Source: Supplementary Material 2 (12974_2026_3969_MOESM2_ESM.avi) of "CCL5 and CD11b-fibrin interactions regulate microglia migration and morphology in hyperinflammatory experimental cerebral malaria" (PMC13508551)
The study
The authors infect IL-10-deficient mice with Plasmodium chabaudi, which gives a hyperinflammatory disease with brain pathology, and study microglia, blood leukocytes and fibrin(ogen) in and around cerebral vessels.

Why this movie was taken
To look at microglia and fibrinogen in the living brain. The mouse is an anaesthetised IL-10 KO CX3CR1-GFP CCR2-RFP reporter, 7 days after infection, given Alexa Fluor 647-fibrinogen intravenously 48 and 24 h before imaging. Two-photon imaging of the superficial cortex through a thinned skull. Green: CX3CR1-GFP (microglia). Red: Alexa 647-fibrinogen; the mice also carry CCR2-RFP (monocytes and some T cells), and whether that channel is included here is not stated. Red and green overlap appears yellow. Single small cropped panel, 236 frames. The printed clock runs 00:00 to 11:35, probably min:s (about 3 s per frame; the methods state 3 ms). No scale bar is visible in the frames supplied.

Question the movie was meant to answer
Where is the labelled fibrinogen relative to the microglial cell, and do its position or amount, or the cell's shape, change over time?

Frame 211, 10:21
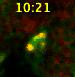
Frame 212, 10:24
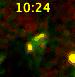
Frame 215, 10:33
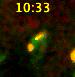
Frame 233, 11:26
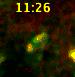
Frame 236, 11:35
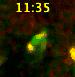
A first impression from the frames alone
A very bright double-positive body appears within one frame interval, settles by about 2 µm and then holds for over a minute. Seen: nothing bright is there at 10:21, a leukocyte-sized body strong in both channels is there at 10:24, and it stays until 11:35 after a short shift toward the larger vessel. Inference: this fits capture from flow followed by firm arrest. The absence of visible rolling over many micrometres is notable, although the approach could have lain outside the crop. It may be a CX3CR1/CCR2 double-reporter monocyte. Other candidates are a phagocyte loaded with tracer, a fibrin-coated cell or microthrombus, or a phagocyte carrying malaria pigment that emits in both channels. It is the only abrupt vascular event in the movie and it is far brighter than the GFP-poor body in the larger vessel, so two different intravascular populations are probably present.

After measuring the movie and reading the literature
A blood cell sticks within seconds
In one film of the brain of a mouse with severe malaria, a single round, cell-sized body glowing in both colours appears at the edge of a small vessel within three seconds and stays for over a minute, most likely an ordinary white blood cell catching on the vessel wall, as is already known in this disease.

What cannot be tested comes first. This is one event in one film, half outside the frame, in a single plane, with red that may be RFP or labelled fibrinogen. Capture on the vessel wall and cell identity are therefore inferences.

The event itself is real. A leukocyte-sized body bright in both colours is absent at 10:21 and fully bright at 10:24. Over 15 s it moves about 2 µm toward the larger vessel, then stays within about half a pixel apart from a slight creep. The microglia does not jump or dim, and the body's colour flickers in step with the microglial puncta, so drift, refocus and overlay are excluded.

The panel is a 1:1 crop of the field in Supplementary Movie 1, taken as a separate recording though order and overlap were not settled. On that map the body is 7-10 µm high and lies at the margin of the side branch, where plasma tracer fades, facing a vessel-associated microglia.

Movie 1 offers one comparison cell in the same branch. A red-only cell is absent in one frame and complete in the next, moves about 3 µm, then about 14 µm, then holds for 51 s. So sudden appearance and holding is not peculiar to the two-colour body. The match is imperfect: that cell paused and hopped before holding, and later dimmed. At 3 s sampling, and with the approach possibly outside the crop, the absence of visible rolling carries little weight.

The green is the distinctive part. The red-only cell has no green above the lumen, so bright red does not leak into green enough to explain it. A search that does detect the body, in place and pasted into six Movie 1 sites, found 0 two-colour arrivals in that movie. At least two kinds of body, red-only and two-colour, therefore occur in or at this vessel, one example of the second. A monocyte with both reporters is the simplest reading: such cells are documented in this reporter pair. A tracer-loaded phagocyte, a fibrin-coated cell and a pigment-bearing cell remain open.

The source paper reports adherent and rolling leukocytes here but does not mention this event. The nearest paper, from the same group in the same mouse, reports many rolling and adherent CCR2-RFP cells in postcapillary venules; monocyte adhesion in cerebral malaria is established. What is left as new is only the two-colour identity, once, unproven. The uncropped recording and separated detectors would settle it.

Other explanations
1. GFP+ phagocyte whose red is tracer, or other tracer-loaded leukocyte: about 20-25% (a kind of captured leukocyte, so it overlaps with the explanation). For: tracer given 48 and 24 h before; filter set for this movie not stated. Against: Movie 1 has red-only round intravascular cells, which the paper reads as RFP. Untested.
2. Fibrin-coated cell, microthrombus or embolus: about 10%. For: emboli and clots reported in this model. Against: 647-fibrin alone should not give strong green; body is round and compact.
3. Pigment-laden or autofluorescent phagocyte: about 5-8%. For: R/G near that of the microglial puncta (1.22 against 1.10), as broad emission would give; saturation pulls both toward 1. Untested.
4. Cell entering from the right outside the crop or from another depth, including one outside the lumen: about 10%. For: half the body is unseen; it lies at the tracer edge. Against: full brightness in one interval.
5. Tissue drift, refocus, splice or overlay: under 2%.

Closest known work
Nearest: PMC10636186 (passages opened), same group, reporter mouse and parasite: many rolling and adherent CCR2-RFP+ cells in postcapillary venules, plus emboli. Left over: the two-colour body, not described in the passages read.
PMC4102563 (passages opened): GFP+ Ly6C+ monocytes roll and firmly adhere in brain vessels in P. berghei ANKA. Differs: parasite, single reporter.
PMC4256476 (passages opened): rolling, crawling and firmly attached leukocytes in cortical postcapillary venules in cerebral malaria. Differs: antibody labels.
PMC5332504 (passages opened): CX3CR1-GFP monocytes crawling inside spinal cord vessels. Differs: autoimmune disease.
PMC5097435 (passages opened): CX3CR1-GFP CCR2-RFP double-positive cells are 20% of GFP+ cells in sham and days 1-2, 33% at days 3-5. Differs: stroke, fixed tissue.
PMC11119841 (passages opened): the CCR2-RFP signal does not separate monocyte subsets, so two colours are plausible in either.

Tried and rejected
Drift, refocus, gain change, repeated frames, overlay. Movies 1 and 2 being one recording: frame-difference noise shows no convincing common lag (largest mean about 0.06); no positive control was run, so order and any overlap stay unresolved.
Two-colour step search in Movie 1: largest step 42, against 178 for the body; pasting the body into six Movie 1 sites gave 134-148, so such an arrival lasting 12 frames or more would have been seen. Of the ten largest red steps there, none reaches a two-colour step above 42. At the body's site the Movie 1 maximum is R 196, G 109, below the body.
Yellow pixels at the left edge (frames 55-93) belong to a structure fixed there. Earlier draft error corrected: the red-only cell's y in frames 103-104 was clipped by my window in a check (328.5, 326.7); a check gives 335.2, 330.4, and it did not stop at once.
The claim that the body is far brighter than that in the larger vessel: red is clipped, so not rankable as cell brightness.

